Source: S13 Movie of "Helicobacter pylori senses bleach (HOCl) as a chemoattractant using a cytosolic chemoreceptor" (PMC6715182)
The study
The authors examine how the stomach bacterium Helicobacter pylori responds to hypochlorous acid (HOCl, bleach), an oxidant made by neutrophils during inflammation, and test the role of TlpD, a cytosolic chemoreceptor and one of the four chemoreceptors of this species.

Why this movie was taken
It is a point-source assay on a mutant lacking TlpD (tlpD, strain G27 background). Two panels, labelled in the frames: left, micropipette with buffer only (500 mM phosphate, pH 6.7); right, micropipette with 10 mM HOCl in the same buffer (label "NaOCl"). The protocol is to film swimming bacteria first without the micropipette, then lower it into the swarm and start a gentle constant flow. Transmitted light, no fluorescent marker, 40x objective, 37°C. Videos were captured at 30 frames per second; the playback speed of this file is not stated and no readable clock is visible in the frames supplied. Scale bar 10 µm.

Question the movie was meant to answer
Does the number or distribution of tlpD bacteria in view change after the micropipette is introduced, and does this differ between buffer and HOCl?

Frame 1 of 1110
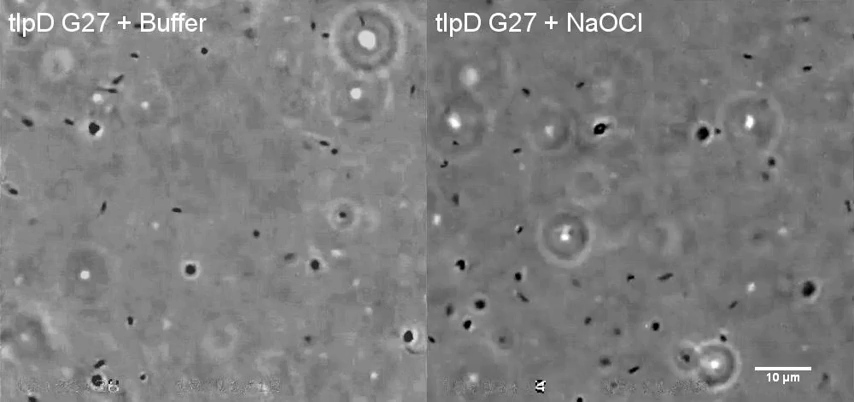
These *Helicobacter pylori* cells are short rods that, as known from other work, swim by rotating a bundle of sheathed polar flagella. Chemoreceptors set the activity of the kinase CheA, which phosphorylates CheY. CheY-P acts on the flagellar motors to promote reversals, so a cell that changes its reversal rate as conditions improve or worsen drifts along a gradient. This mutant keeps the membrane receptors TlpA, TlpB and TlpC but lacks cytosolic TlpD, which is linked to oxidative-stress and energy-related sensing. The experiment asks whether the cells can still redistribute around HOCl without it. The buffer panel controls for flow, disturbance and the phosphate itself. Strong buffering should also limit pH changes, since in other work both TlpA and TlpD sense acid (PMC5245789) and TlpA is still present here.

No micropipette is visible in either panel, so this appears to be the baseline. The bacteria are scattered without an obvious cluster or cleared zone, with a few tens of dark cells in focus per panel and somewhat more on the HOCl side, so each panel is best compared with its own start. Many are short rods; the rounder, haloed bodies could be rods seen end-on, coccoid cells or small clumps, and the ringed bright spots are probably objects out of focus. A single frame cannot show who is swimming.

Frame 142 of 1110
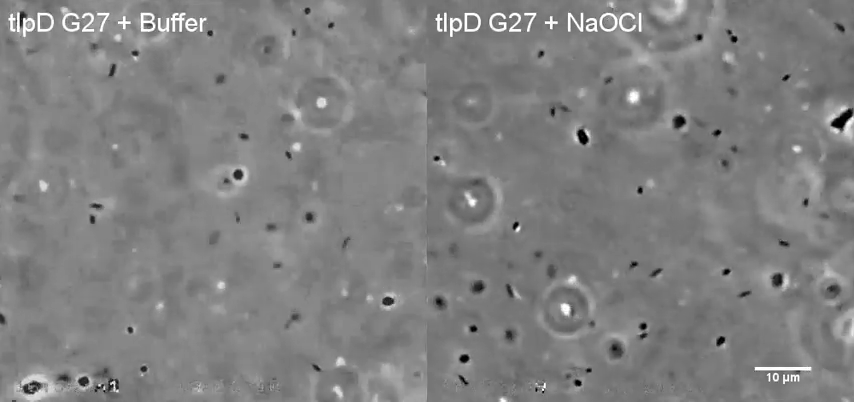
The population is still at baseline: swimming tlpD cells move through the focal plane without building up or clearing anywhere, and no micropipette is recognisable in either panel. One rod in the HOCl panel swims two clockwise turns of a circle about 4 µm wide, roughly 1.5 s each, so some cells are already propelled by their flagella close to a surface. In other work, clockwise circles seen from the bulk fluid mean counterclockwise flagella pushing the cell (PMC7834020), although the viewing side is not known here. A few rods near the scale bar in the same panel instead only creep along. This suggests a mix of motile and idle cells. Numbers stay roughly level, and the HOCl panel remains the denser one.

The out-of-focus objects glide in a shared direction within each panel, much farther than many in-focus bodies, which is passive drift that differs with depth rather than chemotaxis. The angular dark mass entering at the HOCl panel's edge is probably a drifting clump. One haloed body stays round throughout, favouring a coccoid cell or clump over a rod briefly seen end-on; another changes outline, as if tumbling.

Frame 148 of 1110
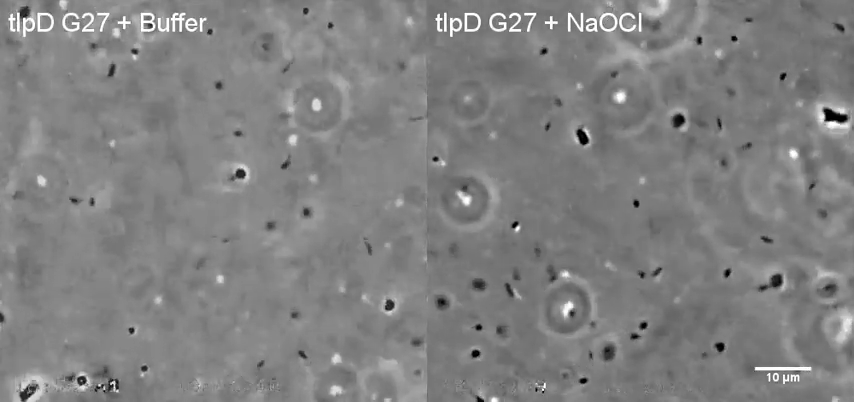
The tlpD cells are still swimming in individual directions, with no shared bias. In the HOCl panel, one rod advances about 3 µm toward a round haloed body while another nearby travels a similar distance the opposite way. Several in-focus neighbours barely move. Opposed paths among near-stationary cells cannot come from a single local current, so at least the rod moving against the drift of the out-of-focus objects is probably propelled by its flagella. This is stronger evidence of motility than the earlier turnover of cells.

A compact dark dot beside the larger haloed cell lengthens into a thin rod while shifting only slightly, as expected if a rod seen end-on pitches into the focal plane. Some small dots are therefore rods, though the larger round body nearby keeps its shape. The angular clump turns as it drifts inward, probably passively.

No micropipette, cluster or cleared zone is visible, and this brief interval is too short to reveal redistribution.

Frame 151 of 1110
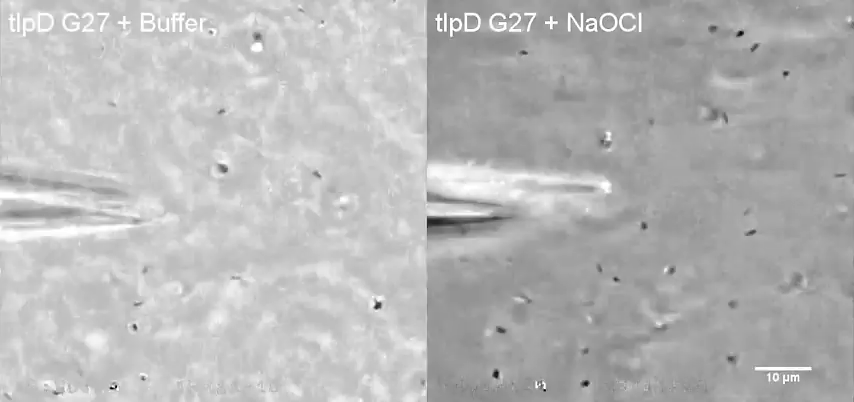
The tlpD cells now share the field with a micropipette in both panels, so any cell near the HOCl tip may be exposed to oxidant. At pH 6.7 most of the chlorine species is uncharged HOCl, which can enter cells. It would diffuse 10 µm in well under a second, but medium and cell components consume it, so exposure should fall steeply with distance. The frames do not show whether flow has started.

Both pipettes appear at once, across an edit that is probably short. The recorder's seconds counter ticks once every 30 frames, so playback is real time, and its legible digits suggest only about a second or two is missing. Several slow haloed bodies seem to reappear in nearly the same arrangement, shifted about 2-5 µm, away from the pipette with HOCl but toward its side in buffer, probably pushed as the glass came down. In-focus cells drop by about half or more in both panels, including buffer, so the drop cannot be read as flight from HOCl; changed focus and disturbance explain it better. The HOCl panel remains denser, with a haloed body and a rod within about 10 µm of the tip. Neither panel shows a clear cluster or cleared zone.

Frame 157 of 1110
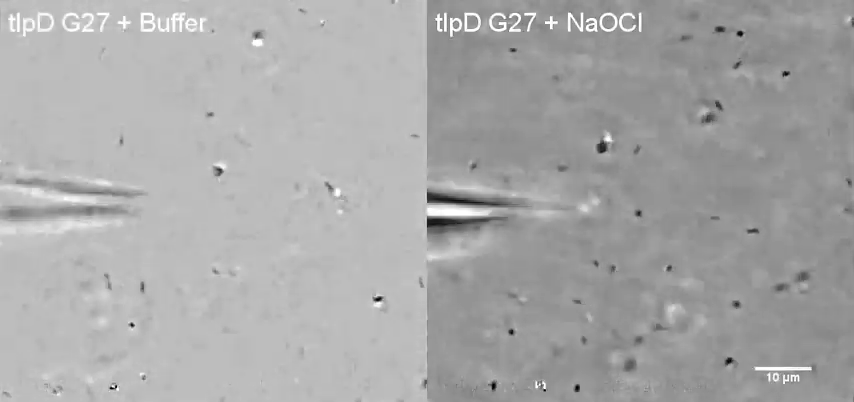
Individual tlpD cells keep swimming, with no sign yet of a shared response to either pipette. In the HOCl panel, one rod far beyond the tip covers about 4 µm in a steady, nearly straight path, while two close neighbours shift less than 1 µm. This fits flagellar propulsion better than a local current. At real-time playback it would be about 20 µm/s, a plausible *H. pylori* speed. Its path points roughly toward the pipette, whereas a buffer-panel rod moves about 3 µm away; single runs like these cannot reveal attraction or repulsion.

The haloed body and rod near the HOCl tip remain there, the rod shifting about 2 µm. No cells are visibly swept outward, so flow is either gentle or not yet started. The pipettes appear to be settling.

More rods are now distinct in both panels, probably because the image is clearing after the cut. The low count at pipette appearance was therefore at least partly visual, and this frame is a better starting point.

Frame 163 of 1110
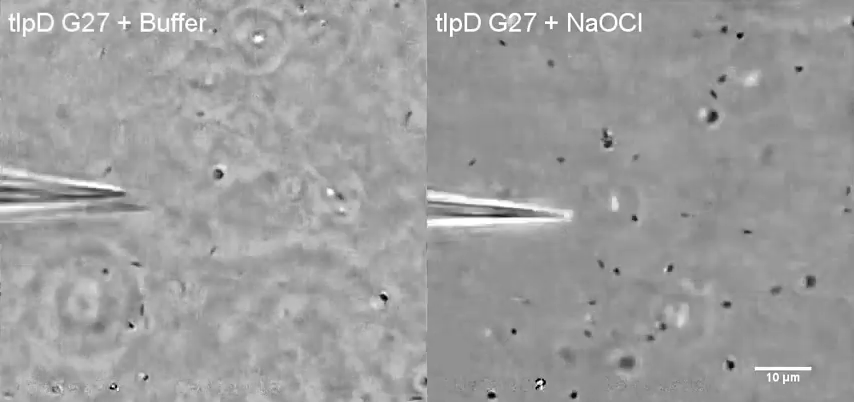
The tlpD bacteria are still swimming individually, with no coordinated retreat from HOCl. The HOCl pipette has sharpened in the focal plane, so cells beside it now share its depth, but its tip also draws back about 3 µm. The small dark cell about 11 µm ahead of the tip shifts only about 1 µm. Either the cell is idle and flow is weak or absent, or the cell is stuck. One pale, out-of-focus body ends about 6 µm farther from the tip, roughly half of it because the glass retracts; without matching movement by its neighbours this is not evidence of outflow or repulsion.

Farther off, one rod moves steadily about 2 µm away from the HOCl pipette. In buffer, another covers roughly 5 µm toward the pipette. Both fit ordinary flagellar runs, and two paths cannot show a bias.

The haloed body near the HOCl tip now resolves into a dark mass with a smaller part attached, favouring a small clump over a single coccoid cell. Numbers are recovering, and the interval is too short to judge redistribution.

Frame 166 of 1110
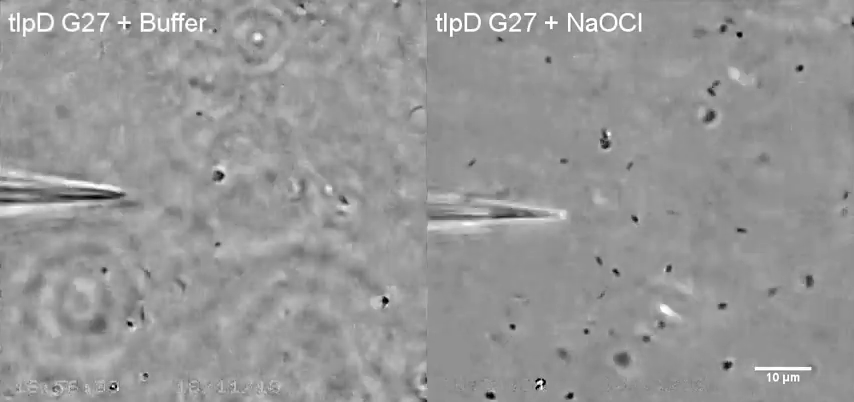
The tlpD cells still show no collective response: the rods nearest the HOCl tip reorient rather than leave. The small cell, now about 14 µm ahead of the opening because the glass keeps drawing back, lengthens from a compact dot into a tilted rod while moving less than 1 µm, so it is free to pitch, by Brownian rotation or weak flagellar activity, which makes firm sticking less likely. A rod farther out covers about 2 µm obliquely toward the pipette's side, probably by swimming.

The pale body in front of the tip now lies about 3 µm closer, if it is the same object, weakening its earlier outward shift as a sign of flow. Several scattered cells also creep up to 1 µm toward the pipette's side. Slow bodies in this panel already drifted that way, at just under 1 µm/s, before the pipette arrived, so this is background current rather than attraction or a jet from the tip. Buffer cells mostly stay in place, with a few short moves.

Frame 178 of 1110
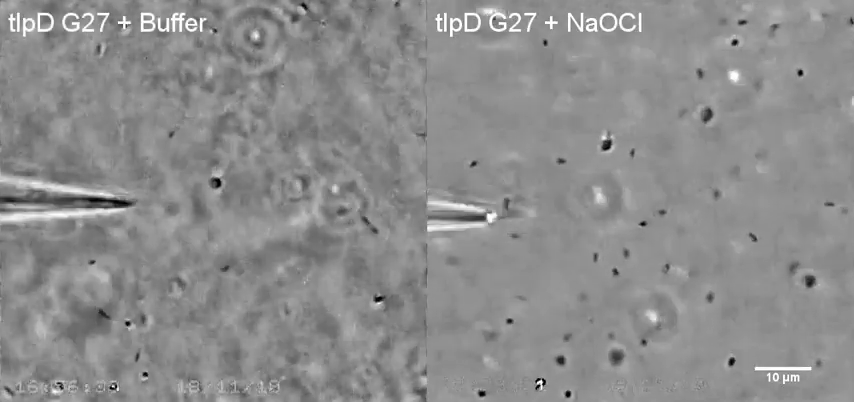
The tlpD cells keep swimming on their own courses while the HOCl source itself is repositioned. The pipette's tip pulls back about 5 µm over the interval; its bright refractile part drops back farther, leaving only a faint true tip ahead of it. The small clump and the cell ahead of the opening therefore go from roughly 15 and 14 µm to about 19 and 20 µm away with hardly any movement of their own. That gap is not repulsion, and any HOCl reaching them should fall. The nearby cells are not dragged back with the glass, and the tilted rod ahead of the tip shifts only about 1 µm outward. A rod now seen beside the end of the shaft was probably hidden by the pipette rather than drawn in.

In buffer, one rod steadily covers about 6 µm toward the pipette's side while another travels as far obliquely away and comes into view lengthwise. These opposed runs again fit undirected flagellar swimming, and neither panel shows clear accumulation or clearing.

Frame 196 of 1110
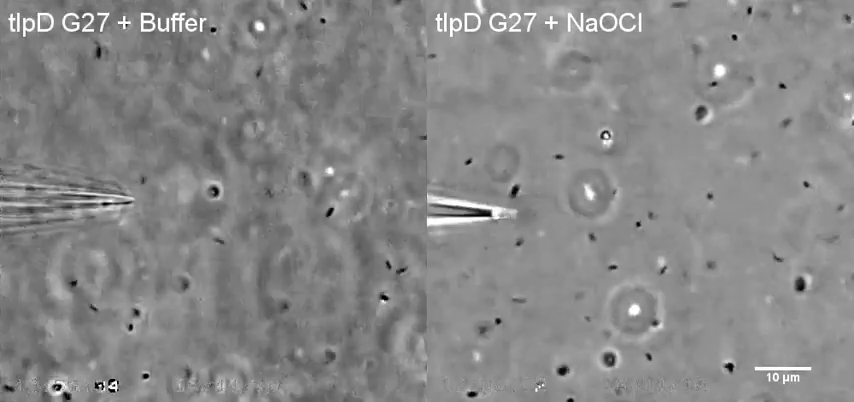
The tlpD cells remain motile and undirected, and the buffer cells show that they can turn around without meeting HOCl. One rod swims toward the buffer pipette, then curves smoothly away; another, farther below the same pipette, appears to trace most of a loop about 5 µm across. Both bend in the same sense, as flagellated bacteria often do near a surface, so hydrodynamics probably explains these turns. A third buffer rod covers about 9 µm toward the tip, slowing as it nears. None of these paths alone shows chemotaxis.

In the HOCl panel, the tip draws back a further 3 µm or so, while the rod beside the pipette shifts about 3 µm and reorients but stays about 4 µm from the tip. Pale bodies and many cells drift 1-3 µm toward the pipette's side, so no outward jet is evident. Numbers stay similar there; extra buffer rods sharpen with a focus change.

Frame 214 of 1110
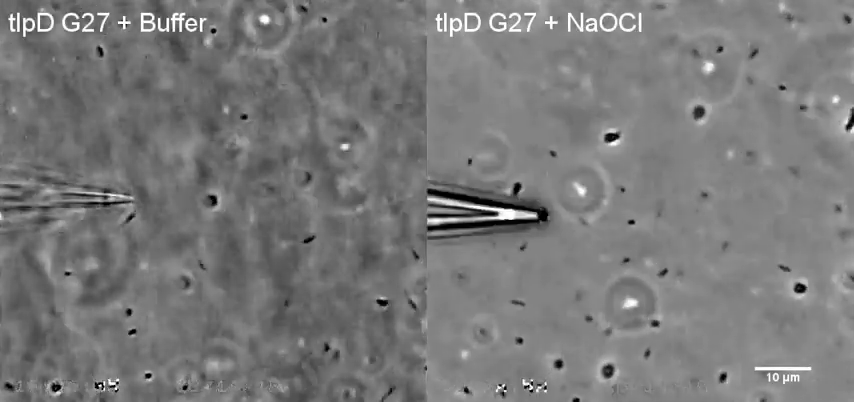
The tlpD cells have not rearranged around HOCl, although the source has moved closer to some of them. Late in the interval the visible HOCl tip jumps forward about 5-6 µm and comes into sharper focus, while neighbouring cells carry on in continuous tracks. A repositioned or refocused pipette explains this better than another cut. A small cell ahead of the opening goes from roughly 21 to 14 µm away, and most of that change is the glass, since the cell itself creeps only about 1 µm. The rod beside the pipette stays put and now flanks the shaft. If HOCl is flowing, exposure ahead of the tip should rise, but too little time has passed to judge a response.

Motile cells still take varied courses. Far from the HOCl tip, one rod swims roughly 9 µm outward. In buffer, a rod approaches to within about 3 µm of the tip, and another travels about 8 µm, then pauses. Neither panel shows accumulation or clearing.

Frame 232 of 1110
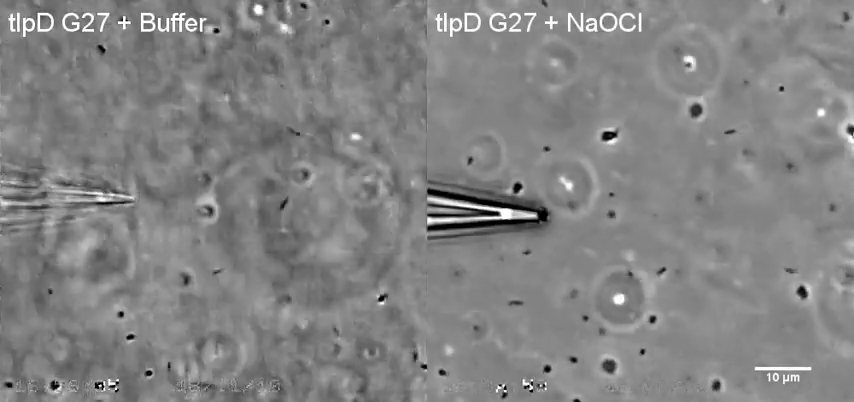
The tlpD cells keep swimming on undirected paths. The rod that had come within about 3 µm of the buffer tip now swims about 16 µm outward in a nearly straight run, slowing and then speeding up, before edging back slightly. A haloed neighbour close to its path instead creeps nearly 2 µm mostly sideways, so a jet from the pipette is unlikely to have carried the rod out. Leaving a tip therefore happens without HOCl, and the earlier approach was a passing visit rather than attraction. A second buffer rod bends through a smooth arc about 13 µm long and ends only about 3 µm from its start, again resembling hydrodynamic circling near a surface.

Ahead of the HOCl tip, the small cell drifts about 3 µm closer, in step with nearby pale bodies, so this is probably passive movement. The rod flanking the shaft stays put, and farther off another swims roughly 5 µm toward the pipette's side late on. No collective retreat or accumulation is visible, although actual HOCl exposure remains unknown.

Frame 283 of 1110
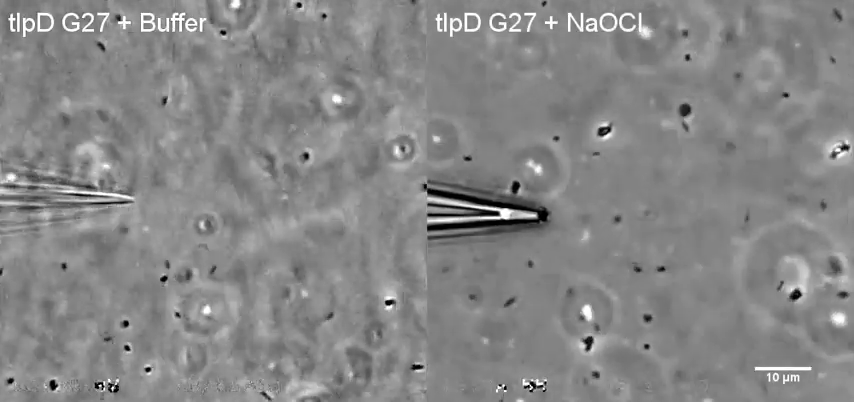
The tlpD cells still swim past and away from the pipettes without gathering or clearing around either. In buffer, a compact dark body travels about 19 µm along a smooth, gently curving path, sharpening as it nears the focal plane. It passes one haloed neighbour, which shifts only 2-3 µm, and stops beside another that barely moves, so it is probably a swimming rod seen nearly end-on. It stays roughly 12-15 µm from the tip, neither drawn in nor driven off. A buffer rod also appears to run about 17 µm outward in an almost straight line at roughly 15 µm/s.

In the HOCl panel, one rod about 17 µm from the tip swims slowly clockwise round a circle about 4 µm wide, beside a neighbour that hardly moves. Circling near a surface, seen before any pipette, therefore continues with the HOCl source present. The small cell ahead of the tip and the rod flanking the shaft barely shift. Several were idle before, so oxidant damage to motility cannot be inferred. A larger dark body drifts about 5 µm obliquely toward the pipette's side, again without sign of an outward jet. In-focus numbers stay broadly similar in the HOCl panel and rise somewhat in buffer as its image clears.

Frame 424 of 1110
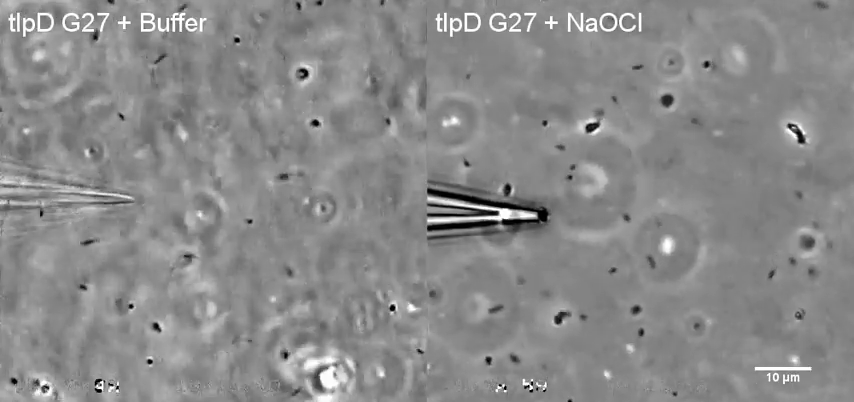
The tlpD population is still mixing by individual swimming and slow drift, without clearing or gathering around either source. The pipettes have now been present for about 9 s, whereas in a similar assay *H. pylori* had mostly cleared from acid within ten seconds (PMC5245789). The lack of rearrangement is therefore becoming informative, though it still cannot separate a missing response from low HOCl exposure.

Near HOCl, rods repeatedly appear about 9-12 µm from the tip, including two there now, so that region is not avoided, and the rod circling about 17 µm away completes more slow turns in place. The rod beside the shaft shifts only about 1.5 µm. Slow in-focus bodies typically drift about 2 µm toward the pipette's side, no faster than before the pipette came in, and a deeper out-of-focus object travels over 30 µm that way, which is background current and argues against a strong outward jet. The angular clump changes outline as it drifts, probably tumbling.

In buffer, swimming rods trace long arcs and full circles up to about 10 µm wide, passing close to the tip without stopping there. Such circling near a surface keeps cells in place with no attractant present. In-focus numbers stay broadly level in both panels.

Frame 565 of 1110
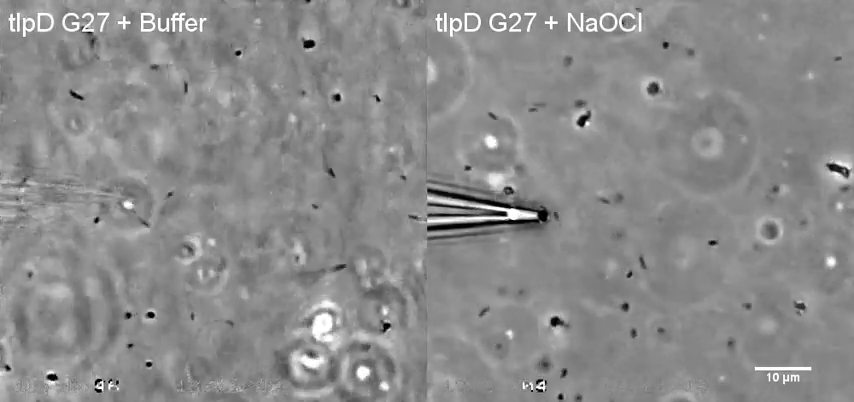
The tlpD cells still visit the HOCl source rather than avoid it. One rod swims in at about 18 µm/s, passes roughly 5 µm from the opening and swings clockwise through a loop about 10 µm wide; it then meets a second rod about 6 µm from the tip. One of the two ends about 2-3 µm beyond the opening, where exposure should be highest if HOCl is flowing, while the other carries on round. Neither stops nor turns back on nearing the tip. Three or four rods also come close together about 14-19 µm away, then disperse within roughly a second, as expected of crossing paths. In-focus numbers stay near thirty, with no cleared zone after about 14 s.

A deep out-of-focus object drifts steadily past the HOCl tip for about 30 µm without being pushed outward, so any delivery at its depth must be gentle. The angular clump instead turns and travels several micrometres away, against its neighbours' drift, so attached swimming cells may propel it; my earlier passive reading now looks doubtful.

In buffer, one rod circles at about 30 µm/s, each turn 7 µm wide and taking about 0.75 s, and others pass within a few micrometres of the fading tip. Looping and proximity are therefore not specific to HOCl.

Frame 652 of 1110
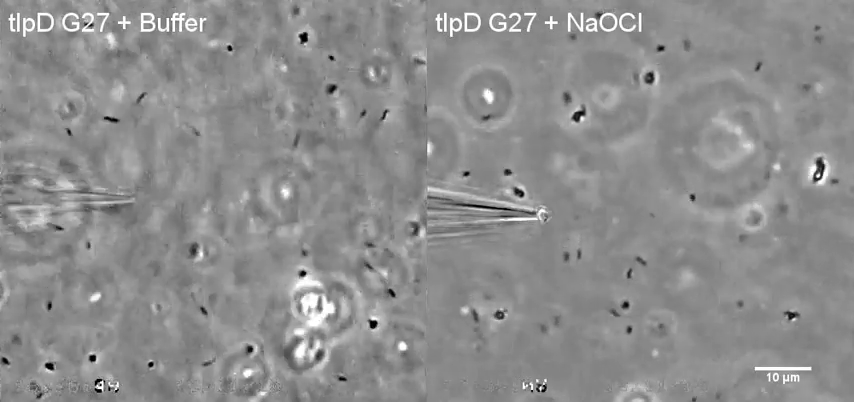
The tlpD cells still show no collective response about 17 s after pipette appearance, with in-focus numbers in the upper twenties or near thirty in the HOCl panel. The rod beside the HOCl opening stays within about 2-3 µm of it for about 1.5 s without leaving. A second, looping rod joins it, and the pair, about 3 and 7 µm from the opening, then moves sideways together to about 8 and 9 µm, covering roughly 9 µm in 1.4 s. Keeping the same spacing and speed suggests a weak local flow as the pipette changes focus, though parallel swimming is possible; two cells do not establish repulsion. Rods about 18 µm away barely shift. The rod flanking the shaft creeps only about 1.5 µm toward the tip.

A dark haloed body travels about 10 µm toward the HOCl pipette in 1.4 s, then turns and goes about 4 µm back out, while a similar body shifts less than 2 µm. Reversal against the drift fits a swimming cell or clump better than passive flow. The angular clump also turns and returns toward the pipette.

In buffer, rods pass beneath the shaft while the zone just beyond the tip often lacks in-focus cells. Sparse space near a tip is therefore not specific to HOCl.

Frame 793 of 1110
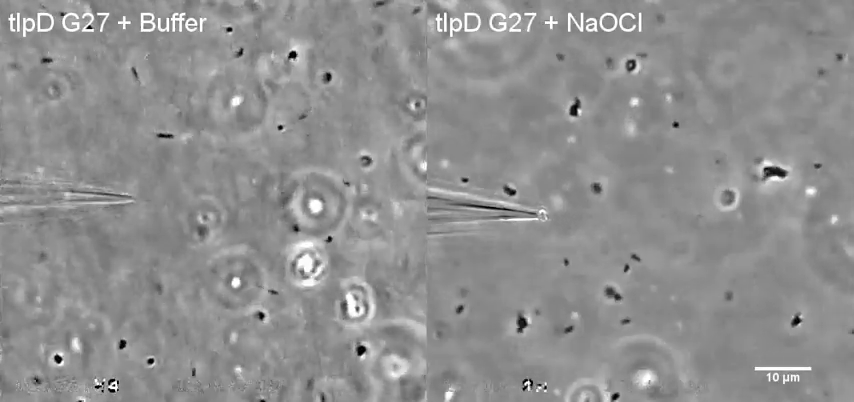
The tlpD cells still show no common escape from HOCl, and one dark cell or small clump reverses toward the source. The body that had turned back first moves farther out, to about 32 µm from the HOCl tip, then reverses and comes in to about 11 µm in roughly 3 s, while a haloed neighbour drifts only 4 µm that way. Turning round twice fits flagellar propulsion with reversals better than drift, and nothing repels it on the way in, though one path is not attraction. The rod beside the shaft and a pair about 18 µm from the tip shift 1-1.5 µm. The angular clump tumbles about 8 µm pipetteward.

In-focus counts slip in both panels, to the low twenties with HOCl. Because buffer loses cells too, this is not a sign of HOCl avoidance; cells leaving the focal plane are a likely cause.

In buffer, bright out-of-focus bodies that overlapped glide apart at different rates. They probably lay at different depths, so this is not a clump breaking up. About 21 s after pipette appearance, neither panel has a cleared zone attributable to its source.

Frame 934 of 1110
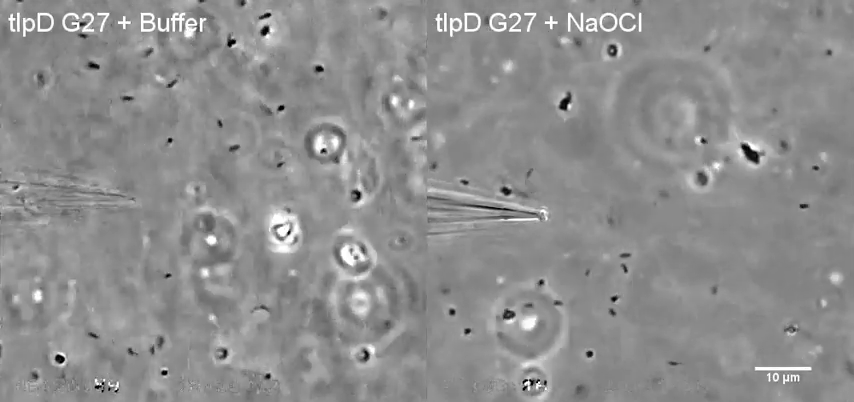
About 26 s after pipette appearance, the tlpD cells still occupy the surroundings of the HOCl source. The body that approached HOCl comes within about 8 µm of the tip, then slips out of focus and lingers faintly about 9-12 µm away, neither fleeing nor closing in. Two small cells lie side by side about 12 µm from the tip for nearly a second, and a thin rod finally appears about 8 µm away, across the shaft. The pair 17-18 µm away barely shifts. The sector straight ahead is sparse, but so is the zone just beyond the buffer tip.

In-focus numbers recover in both panels, to the mid or upper twenties with HOCl and above thirty in buffer. Swimming buffer rods curve and circle repeatedly, mostly clockwise, as cells pushed by their flagella near a surface do in other work (PMC7834020), so the buffer gain probably reflects swimmers held at the focal plane.

The angular clump turns and wavers back outward while its haloed neighbour drifts smoothly about 6 µm pipetteward, consistent with attached swimmers. In buffer, a curved rod lingers within 2-3 µm, changing angle, as expected of a slow or idle helical cell.

